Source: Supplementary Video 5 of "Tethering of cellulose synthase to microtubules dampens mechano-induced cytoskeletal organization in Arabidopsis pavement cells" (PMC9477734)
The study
The authors image the epidermis of young Arabidopsis cotyledons live to study how cellulose synthase complexes (CSCs), which make cellulose at the plasma membrane, and cortical microtubules relate to cell shape and mechanical stress. To change stress in the tissue, they wound the cotyledon with a syringe needle tip and film neighbouring pavement cells.

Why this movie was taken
It belongs to the ablation experiments (cotyledons at about 48 h after dissection from the seed coat; apparently wild-type background, not stated for this movie) and is labelled 0 hours after ablation. Left: microtubules (mCHERRY-TUA5, magenta). Middle: cellulose synthase (GFP-CESA3, green), with white arrowheads not explained in the caption. Right: computer-detected CSC spots, shown as an average projection that builds up over time. Solid yellow lines are approximate cell outlines; the dashed line and asterisk mark the ablation site. Spinning disk surface projections, 1 min apart, 0 to 15 min. Scale bar 10 µm.

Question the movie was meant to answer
How do CESA3 spots and microtubules behave in a cell next to the wound during the first 15 min?

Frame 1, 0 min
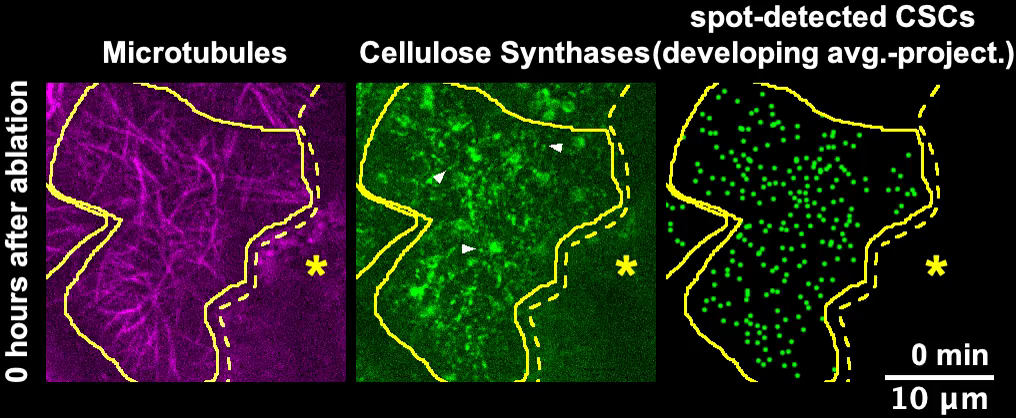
This pavement cell borders a neighbour just killed with a needle, and the movie probes how its wall-building machinery copes in the first minutes. Cellulose synthase complexes normally spin cellulose into the outer wall while moving through the plasma membrane, pushed by their own polymerisation. In other Arabidopsis cells they travel roughly 200–350 nm per minute, often along cortical microtubules to which the linker CSI1/POM2 couples them. A turgid cell's wall carries tension, and a dead neighbour should redirect that tension around the wound. Microtubules in other wounded epidermis realign circumferentially, but over hours, so the question is whether the synthases change sooner.

At this starting point the cell still has an intact cortical array: TUA5 marks distinct filaments in mixed directions, fanning out in the lower lobe, with some running toward the wound edge rather than along it. No wound-parallel order dominates yet. CESA3 appears as many small puncta, probably complexes in the membrane, among larger bright bodies that are probably Golgi or other intracellular compartments. Detected spots cover most of the cell face but are sparser in the part projecting toward the wound, perhaps partly because the surface curves out of the projection there. One frame cannot show whether the complexes are moving; tracks in the building projection will test that.

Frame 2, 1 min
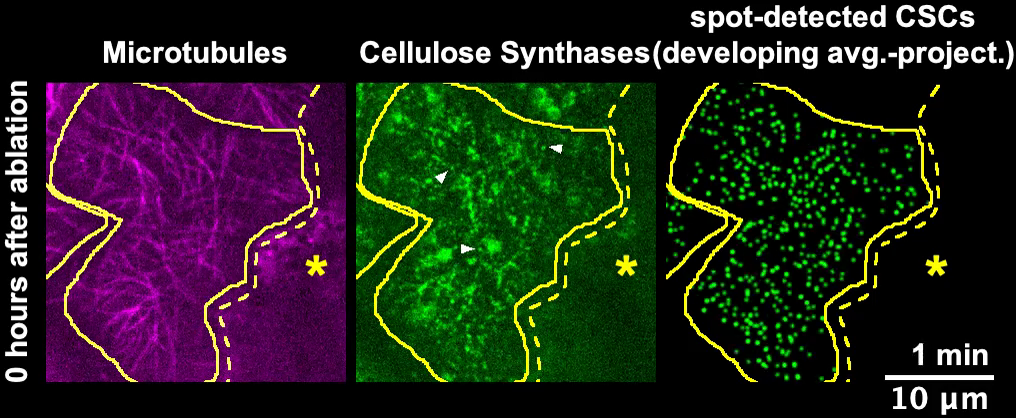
The cell's synthases are moving, and probably making cellulose, in this first minute, but slowly. Puncta that can be followed shift by a median of about 0.12 µm, and the three at the arrowhead tips move with them by about 0.1-0.2 µm. Neighbouring puncta go different ways, so the movement belongs to individual complexes rather than to the cell being carried along. That is slower than the roughly 190 nm per minute measured with the same markers in undamaged cotyledon pavement cells (PMC10043484), perhaps because the wound has already begun to slow polymerisation. The developing projection adds a second set of detections to the first, so its denser dots do not mean that complexes were newly inserted. Many dots now sit in pairs or short doublets, as a small step would leave. The part projecting toward the wound has gained detections too, so its initial sparseness was at least partly incomplete sampling.

The large CESA3 bodies are less settled: one near the cell's indentation is now conspicuous, while the one beside the lower arrowhead remains, probably reflecting Golgi or vesicle traffic beneath the membrane. TUA5 filaments keep their mixed directions and the fan in the lower lobe, so the array shows no wound-parallel reorganisation.

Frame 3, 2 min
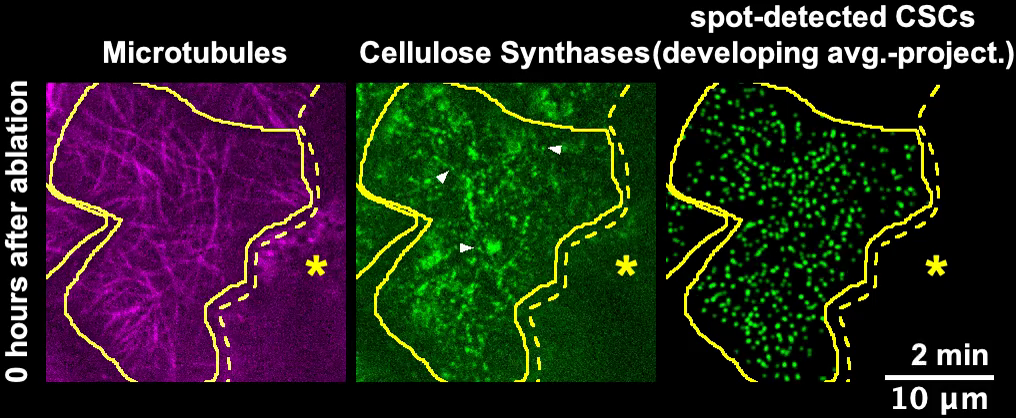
The synthases are still travelling, but they are slowing. The median step over this minute is about 0.09 µm, down from about 0.12 µm in the first, and the puncta at the three arrowhead tips each advance by about 0.1 µm: the upper-left one toward mid-cell, the wound-side one toward the lower lobe and the lower one toward the upper cell. Different directions within one cell fit complexes pushed by their own cellulose rather than a shift of the whole tissue. The larger CESA3 body beside the lower arrowhead persists, whereas the one near the cell's indentation has become more spread out, as a drifting Golgi or changing cluster would.

A file of puncta through the cell's middle also persists, and it lies along a distinct TUA5 filament, so these complexes were probably delivered to or guided along that microtubule. The accumulating detections now form more short chains in several directions, with no common wound-parallel course. Other TUA5 filaments have changed locally, but the mixed array and lower fan remain.

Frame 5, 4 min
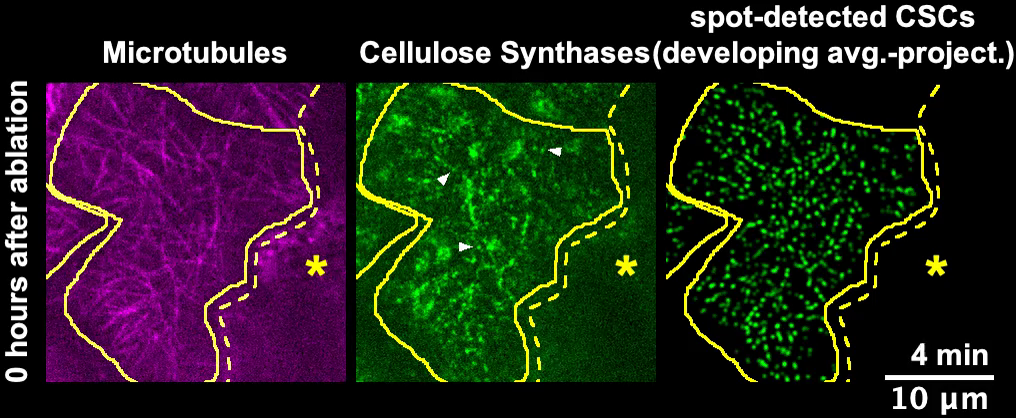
The synthases have made short runs and are now coming to rest. From the start to 4 min the followed puncta have a median displacement of about a third of a micrometre, and the three at the arrowhead tips, including the one nearest the wound, have each gone about 0.35-0.4 µm. Their steps have shrunk to about 0.05 µm per minute, less than half the first. Many accumulated detections have accordingly stretched from dots into short streaks, as complexes pushed through the membrane would leave. The streaks point in several directions, including near the wound, so the cell shows no shared wound-parallel course.

The central file persists although the TUA5 filament along it has weakened, and a shorter file toward the wound is now clearer beside another filament. The big bodies still rearrange: the one beside the lower arrowhead becomes more diffuse while two in the upper cell stand out, which fits Golgi moving under the membrane, but they change less from one minute to the next than at the start. Several TUA5 filaments in the upper cell look weaker, from turnover, focus or bleaching, but the mixed array and lower fan remain.

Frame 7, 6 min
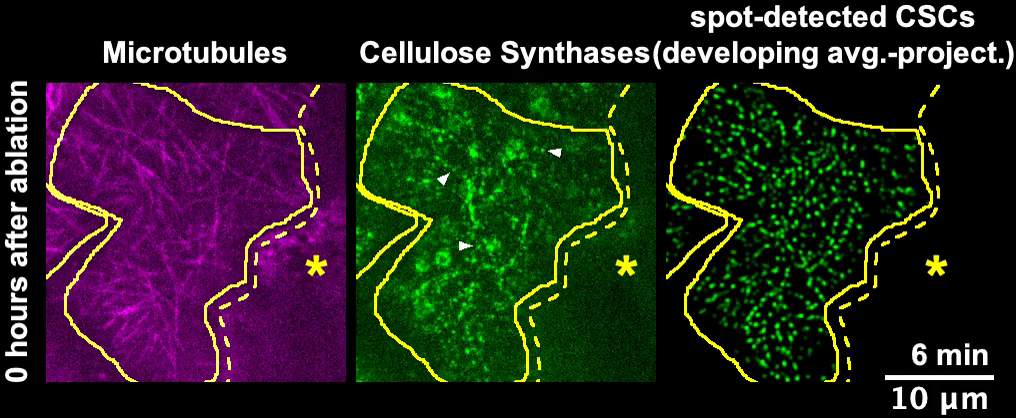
The synthases have now almost stopped. At the usual speed a complex should have gone about 0.4-0.7 µm in these two minutes, but the followed puncta move only about 0.02 µm, and those at the arrowhead tips stay within about 0.1 µm. The accumulated streaks therefore record travel mostly from the first four minutes; they are not being extended, and many detections remain compact dots and short doublets because the runs were so short. A gradual decline to rest fits polymerisation running down better than complexes that were never active. The wound may be the cause, though without a pre-wound movie this is a guess.

The central file keeps its position even as the microtubule along it becomes faint, and the file toward the wound looks more continuous. Near the cell's indentation a CESA3 body becomes a clear ring, the typical form of a Golgi stack seen face-on, while another near the wound-side arrowhead loosens and regathers. TUA5 filaments in the upper cell have rearranged but remain mixed in direction. The array as a whole changes less from minute to minute than at the start, so the microtubules have slowed too, without wound-parallel alignment.

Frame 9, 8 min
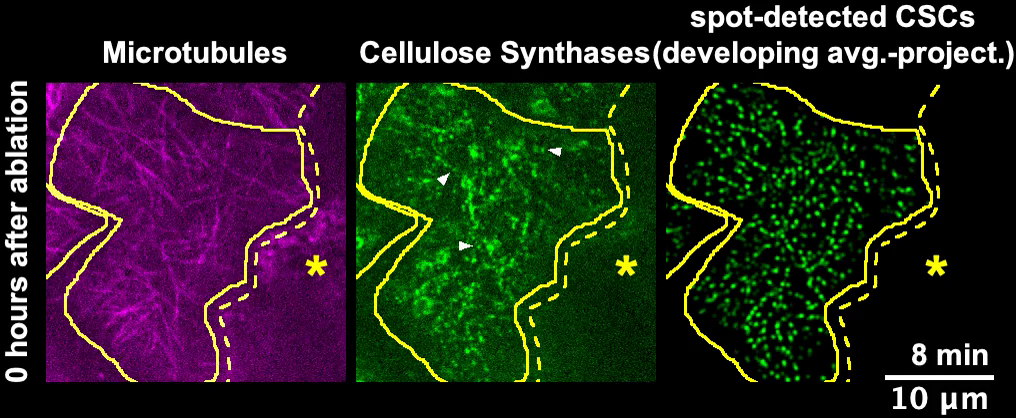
The synthases are now at rest. At typical speeds a complex would have covered about 1.6-2.8 µm by now, whereas most accumulated detections are compact dots and short doublets from runs of about 0.4 µm. Averaging favours stationary complexes and dims moving ones, so some travellers may be missed, but about 60% of puncta still have a counterpart in the same place minutes later, and those at the lower and wound-side arrowheads hold to within about 0.1 µm. Complexes locked to unfinished cellulose but not extending it would look like this; perhaps wound signalling or lost tension interferes with synthesis.

The larger CESA3 bodies change shape without going far. The cluster beside the wound-side arrowhead breaks into smaller pieces, and the ring near the indentation loses its clear form. In an undamaged cell filmed at the same rate in this study such bodies change places from one minute to the next, so Golgi travel is probably subdued here too.

TUA5 filaments still remodel slowly, including a curved one now evident near mid-cell, without wound-parallel order. The filament along the central file is almost gone, yet its synthases stay where they were.

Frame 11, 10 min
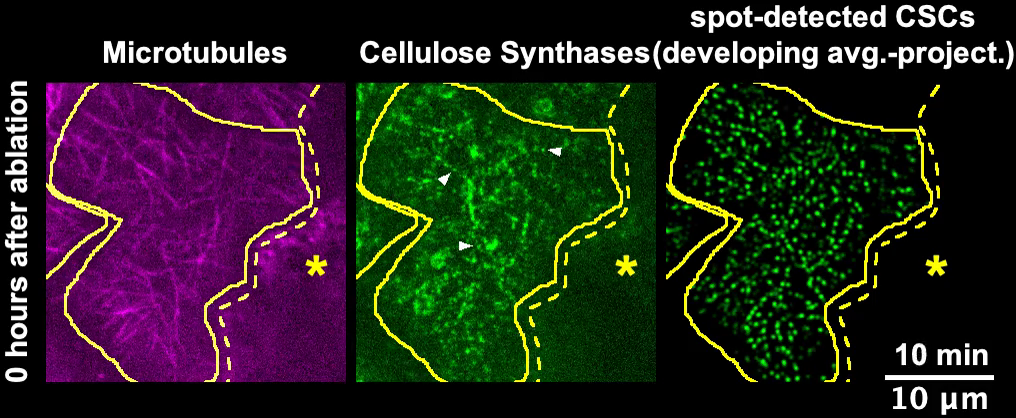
The synthases remain stalled: at typical speeds a complex would have gone 2-3.5 µm by now, yet the puncta at the lower and wound-side arrowheads have not visibly left their tips, and most accumulated detections are still compact. The file toward the wound keeps its place close to a TUA5 filament. The central file also keeps its place, but no filament is now visible along it, although one ran there in the first minutes. Those synthases have outlasted their probable track, so a lasting microtubule is not what holds them; unfinished cellulose in the wall probably does. Some static puncta could instead be small CESA compartments (SmaCCs/MASCs), which increase at the cell cortex when cellulose synthesis is inhibited and usually lie on microtubules (PMC10656550); their shape here cannot exclude this.

Below them, Golgi-like bodies keep reorganising locally. A ring with a narrow centre re-forms near the indentation, the body beside the lower arrowhead becomes compact, and the cluster near the wound-side arrowhead disperses further. The mid-cell TUA5 curve gives way to straighter filaments, still without wound-parallel order.

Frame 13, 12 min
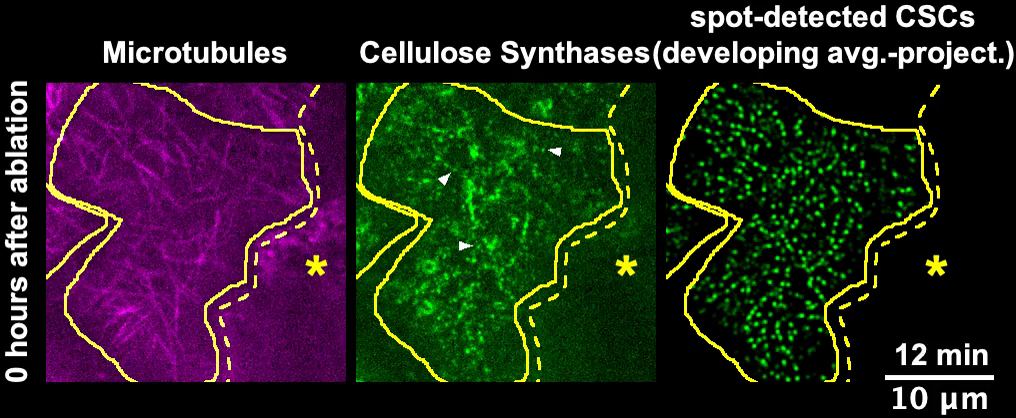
The synthases stay stalled: a complex at typical speed would by now have gone 2.4-4.2 µm, yet the puncta at all three arrowheads keep their places and the accumulated detections remain separate, compact dots. The stationary single puncta carry this argument better than the files do, because a track can persist while complexes pass along it. A paused complex probably stays anchored by its unfinished cellulose, so stopped synthesis need not mean loss from the membrane.

Beneath, the Golgi-like bodies mostly change form close to where they were. The one near the indentation shifts by roughly 1 µm and its narrow centre opens into a clear ring about 1 µm wide, as a tilting stack might, while the body beside the lower arrowhead loosens. A ring in the adjoining cell also opens up without leaving, so weak Golgi travel is not unique to this cell.

A few TUA5 filaments in the upper cell have changed again, but much of the array is where it was two minutes before; the lower fan persists and no wound-parallel array appears.

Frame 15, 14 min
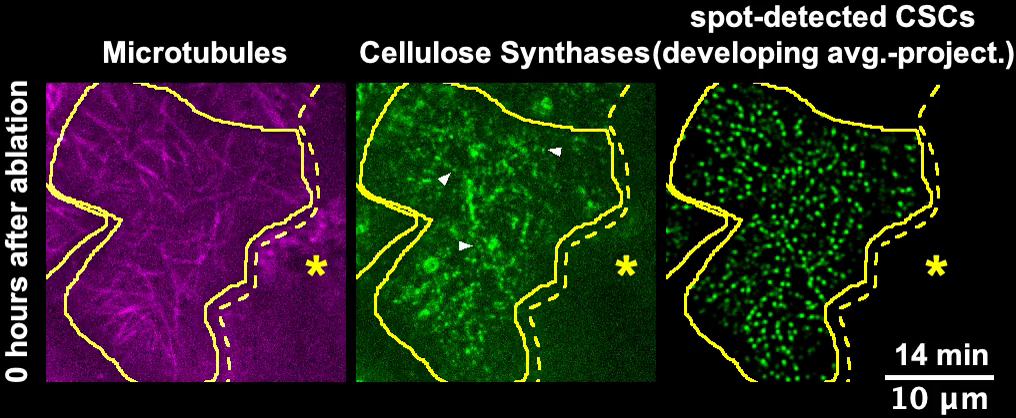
The synthases remain stalled while the cell keeps its microtubules, so loss of tracks is an unlikely cause. In Arabidopsis hypocotyls, complexes keep moving at nearly normal speed even after microtubules are removed (PMC6161165), because polymerisation drives them. A shortage of substrate or energy, or altered regulation of catalysis, is therefore a likelier guess; an energy shortage might also help explain why Golgi-like bodies travel little and the TUA5 array changes slowly. At typical speeds a complex would have gone 2.8-4.9 µm by now, yet the puncta at all three arrowheads hold and the accumulated detections have not merged into long tracks. The projection's stability over these two minutes alone says little, since each new frame adds only about a fifteenth of the average.

The Golgi-like ring near the indentation stays put but thickens, and the body beside the lower arrowhead compacts again. A small ring in the lower lobe gives way to a slanted streak that then shrinks, as a tilting stack or regrouping vesicles might. TUA5 filaments shift locally; the lower fan persists, without wound-parallel order.

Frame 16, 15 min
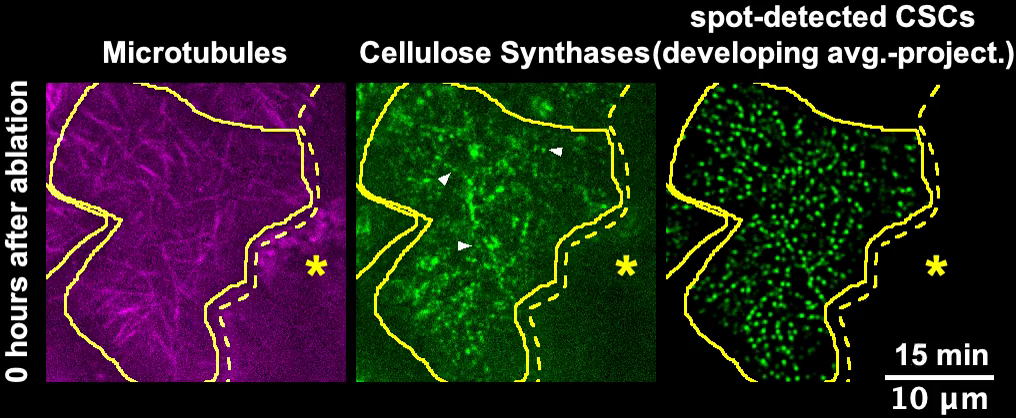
The cell ends its first quarter hour with its synthases at rest after a short early run. A complex at typical speed would have gone 3-5 µm by now, but those followed moved only about 0.4 µm, nearly all of it in the first four to five minutes. The puncta at all three arrowhead tips are still where they stopped, and the accumulated detections remain separate dots rather than tracks.

Beneath the membrane, the Golgi-like ring near the indentation breaks into a few pieces within this minute, while the compact body beside the lower arrowhead opens into an irregular, ring-like cluster. Such changes argue against a dead cell, but they happen nearly on the spot. Golgi travel and microtubule remodelling also became weaker during the first few minutes, so the slowdown reaches beyond the synthases. TUA5 filaments show no wound-parallel order.

A shared cause, such as a shortage of energy or substrate or a wound signal acting on the whole cell, is therefore as plausible as a fault in the synthases alone. This movie cannot separate those causes, exclude CESA compartments for some puncta, or show whether movement later resumes.

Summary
Cellulose synthase complexes move through the plasma membrane because the cellulose they polymerise pushes them forward, and microtubules usually only guide them. In wild-type cotyledon pavement cells they travel about 190 nm per minute (PMC10043484), and faster in hypocotyls. At 0-2 min this wound-bordering cell had CESA3 puncta across its face, a mixed TUA5 array with a fan in the lower lobe, and synthases that still moved: the followed puncta stepped by about 0.12 µm in the first minute and 0.09 µm in the second, neighbours going different ways.

They then ran down. Steps fell to about 0.05 µm per minute by 3-4 min and close to the detection limit by about 5 min, after a total run of only about 0.4 µm, where about 3 µm or more was expected by the end. From 5 to 15 min most puncta stayed put and the accumulated detections remained dots, doublets and short streaks. Golgi-like bodies also travelled less and TUA5 filaments changed less from minute to minute as the synthases slowed. The array faded somewhat, perhaps by bleaching, but kept its mixed directions. Polymerisation probably stopped, but its cause is unknown.

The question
Largely answered. Beside the wound, CESA3 puncta move slowly at first, decelerate over about 4-5 min and then stand still to 15 min; the three arrowed ones each go about 0.35-0.4 µm by 4 min and hardly move afterwards. Microtubules persist without wound-parallel alignment, so the arrest does not need array loss or reorientation, but their remodelling weakens too. In the paper's unwounded example (Supplementary Video 1) the puncta keep moving throughout 15 min and their detections merge into long tracks, so the stall is not a normal result of this sampling. In Supplementary Video 6, two nearby outlined cells, one of them not bordering the wound, slow in the same way at 0 h; by 3 and 6 h detections again form streaks and microtubules are more aligned. The stall is therefore at least partly reversible and not confined to the wound edge. It is still not proved that wounding alone causes it: there is no pre-wound film of this cell, and movement also slows, less completely, within the 3 h and 6 h recordings, so imaging or mounting may contribute. Some puncta could be CESA compartments.

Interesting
First, the arrest is gradual, with about half of all travel in the first two minutes. Because neighbouring puncta move in different directions, this is residual synthesis running down rather than tissue contraction. Confidence is high for the slowing, low for the cause. Filming the same cell before wounding, and a mock-wounded cotyledon under the same illumination, would separate wound from imaging effects.

Second, Golgi travel, microtubule remodelling and synthase movement decline together, although Golgi-like CESA3 bodies still break up and re-form as rings nearly in place. A shortage of energy or a whole-cell wound signal might link them. Confidence is moderate for the shared slowing, low for the link. Image ATP and calcium reporters with CESA3, and a Golgi marker every second.

Third, the central file of puncta lies along a TUA5 filament from 0 to about 6 min, but the filament is gone by 10 min while the file keeps its place to 15 min. The synthases seem held by something other than that microtubule, probably their own cellulose. Confidence is moderate, because this is one file and a dim filament could be missed. Follow many such files after oryzalin and in csi1/pom2 mutants.

